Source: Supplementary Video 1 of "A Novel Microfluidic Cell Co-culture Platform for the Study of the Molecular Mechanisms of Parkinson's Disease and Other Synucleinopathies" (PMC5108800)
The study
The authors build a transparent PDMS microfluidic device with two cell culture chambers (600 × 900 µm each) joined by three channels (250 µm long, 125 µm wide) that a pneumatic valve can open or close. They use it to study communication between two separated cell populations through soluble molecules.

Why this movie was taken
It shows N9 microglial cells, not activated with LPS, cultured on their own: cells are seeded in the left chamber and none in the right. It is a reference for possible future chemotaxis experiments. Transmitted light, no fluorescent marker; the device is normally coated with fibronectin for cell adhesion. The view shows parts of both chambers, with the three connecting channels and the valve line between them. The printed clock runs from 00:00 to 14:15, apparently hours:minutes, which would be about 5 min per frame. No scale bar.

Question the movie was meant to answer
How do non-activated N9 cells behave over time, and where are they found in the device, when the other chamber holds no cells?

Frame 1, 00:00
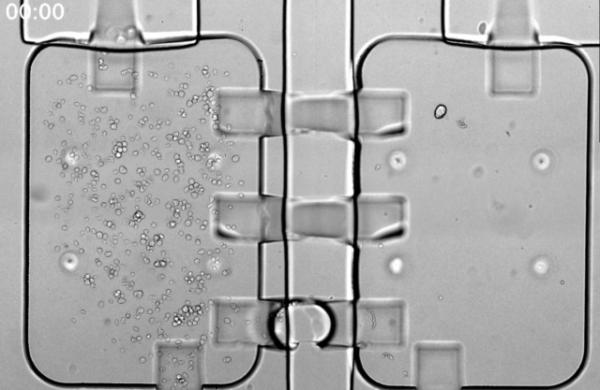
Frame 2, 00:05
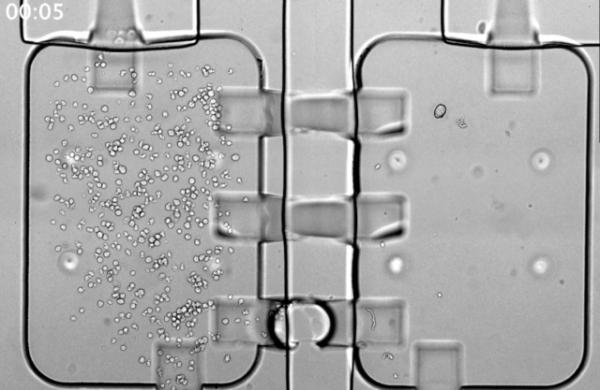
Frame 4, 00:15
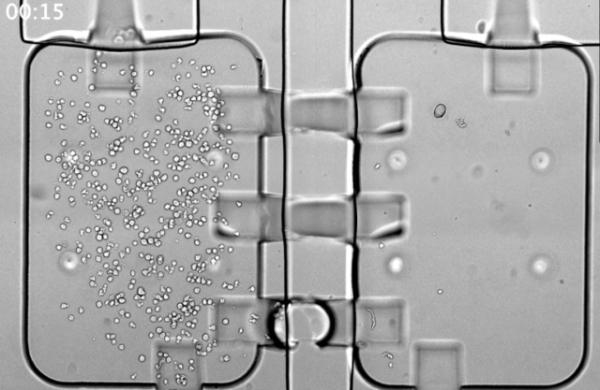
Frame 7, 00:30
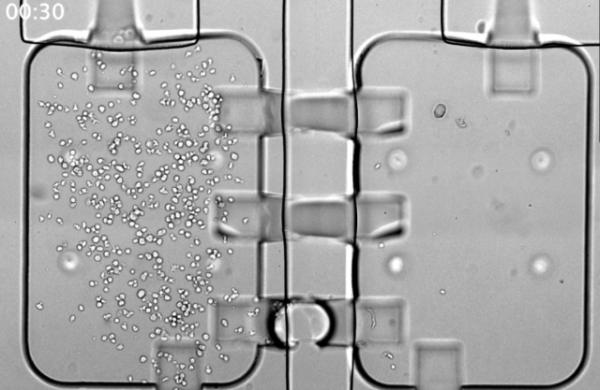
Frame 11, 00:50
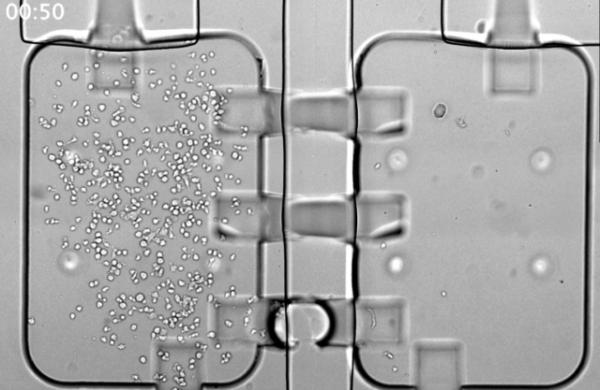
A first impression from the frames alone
Cells crawl for 14 hours, yet the loading pattern does not even out. Seen: the crowded centre and the sparse far outer corner at 00:00 can still be recognised at 14:15, although individual cells move within minutes. The notes give a mean position stable within about 15 µm. Established: independent persistent walkers spread from crowded to empty areas. Inference: if many cells moved like the wallward cell (about 4 µm/min), the chamber should homogenise far more over 14 hours. Something may confine them: mutual cohesion, self-secreted attractant, patchy fibronectin, or only a small motile subset. This challenges the notes' simple random-walk account. A stable mean position alone would not, because spreading can be symmetric.

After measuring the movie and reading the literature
Slow random crawling keeps the loading pattern visible
In this one movie, microglial cells crawl for 14 hours without erasing the pattern in which they were loaded, mostly because a typical cell moves only about 1 µm per minute in random directions, too slowly to even out a chamber nearly a millimetre long.

The observation holds, in one movie. N9 cells crawl for 14 hours, yet the chamber still shows its loading pattern. From about 280 detections per frame, the density map of frames 21-32 correlates 0.83 with that of frames 161-172, and unevenness barely changes. The pattern is not frozen: the sparse lower-left corner rises from about 0.14 to 0.30 of uniform density late on, as cells creep in.

The inference that something must confine the cells is not supported. It took a fast cell (about 4 µm/min) as typical. Isolated cells move a median 0.7-1.05 µm/min (1,663 links), and successive 5-min steps are uncorrelated. A tracking-free measure, the decay of the excess of cells near a cell's earlier position, fits random walkers of D about 1-2 µm²/min and clearly separates faster ones. A control of the tracker on synthetic walkers agrees on about 1.3-2 and shows that loose linking overestimates D.

At such D little evening-out is expected in 12.5 hours. Walkers that ignore one another, given measured steps, match 3 to 4 of 5 late statistics in each of six versions. The misses go both ways. With loose linking, the real pattern persists slightly better than predicted; with tight linking, the real corner fills slightly faster than predicted. By contrast D = 80, which 4 µm/min with an assumed 10-min persistence implies, predicts near-complete mixing.

Attraction was tested in two ways. Drift up the density gradient is not significant at 30-60 min, though a bias of 0.2-0.3 µm per 10 min is about two standard errors. Clustering within 32 µm stays flat (0.75 to 0.78), whereas simulated attraction of just 0.5 µm per step raises it from 0.94 to 1.33. Against this reading, close neighbours within 21 µm do rise from 0.48 to 0.65; division or focus could also cause that. Contact-range cohesion is therefore weakly tested, since touching cells are merged by the detector. Patchy fibronectin is untested, as no coating image exists. Cells differ in motility (438 tracks), but a large immobile majority is excluded.

The paper already says these cells were highly motile, without clear direction, and did not cross; none of the figures opened, nor the supplement, shows their spreading. Slow ungraded microglial motility in such devices is published (PMC3853476), and D of this order is ordinary (PMC4506581). What remains new is one number for one chamber.

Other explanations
Cohesion or self-secreted attractant (0.08): for, the slow-side misses in gate-8 and gate-11 runs, the rise of close neighbours within 21 µm from 0.48 to 0.65 (division and changing focus or cell size would also do this), a marginal up-gradient drift of 0.2-0.3 µm per 10 min, about 2 SE, and published N9 coalescence in chambers. Against, no accumulation of drift at 30-60 min, flat neighbour ratio at 32 and 42 µm where weak simulated attraction is plainly detected, and corner filling not slower than predicted. The detector merges touching cells, so contact-range cohesion is tested less well. | Patchy fibronectin (0.03, untested directly): cells in the sparsest tenth move with D 2.0-2.4, like the rest, and cells enter the corner. | Small motile subset as the full explanation (0.04): motility differs between cells (Spearman 0.44 between track halves, n=438 tracks; excess kurtosis 2.7), but a 70-90% immobile population would keep the pair excess at 0.46-0.65, and it falls to about 0.04-0.06. | Artefact (0.02): focus changes in frames 1-20 and the valve opens near frame 15; motion analysis starts at frame 21 and the right-chamber frame difference is flat.

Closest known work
PMC3853476 (opened), nearest: primary microglia in fibronectin-coated PDMS microfluidics move without a gradient, 0.11±0.07 µm/min in the open chamber (n=120) and 0.35±0.15 in channels (n=79); N9 cells 'disorderly coalesce' in the chamber. Same: slow ungraded motility in a similar device. Differs: N9 motility not tracked, 30-min sampling, no density map. PMC4506581 (opened): cell spreading treated as diffusion, PC-3 D about 132 µm²/h (2.2 µm²/min). Same: framework and order of magnitude; differs: cell type, scratch, proliferation. PMC9493490 (opened): BV-2 scratch closure; no single-cell diffusion in the passages read. PMC9954450 (listing only): BV2 microfluidic wound assay on matrix coatings. Left as new: only a numerical D for N9 cells in this one chamber.

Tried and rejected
First two detectors rejected: missed crowded cells and marked device edges. Corner density in frames 2-5 (0.26) discounted as false detections during focus change. Raw MSD falls from D 2.6 to 1.0 with lag (gate 8), which looks like confinement, but long tracks select slow cells and values depend on gate. Single-D simulations: D=1 gives map correlation 0.82, D=2 0.76, observed 0.83. Up-gradient drift and growth of clumps tested as signs of attraction, without clear support.

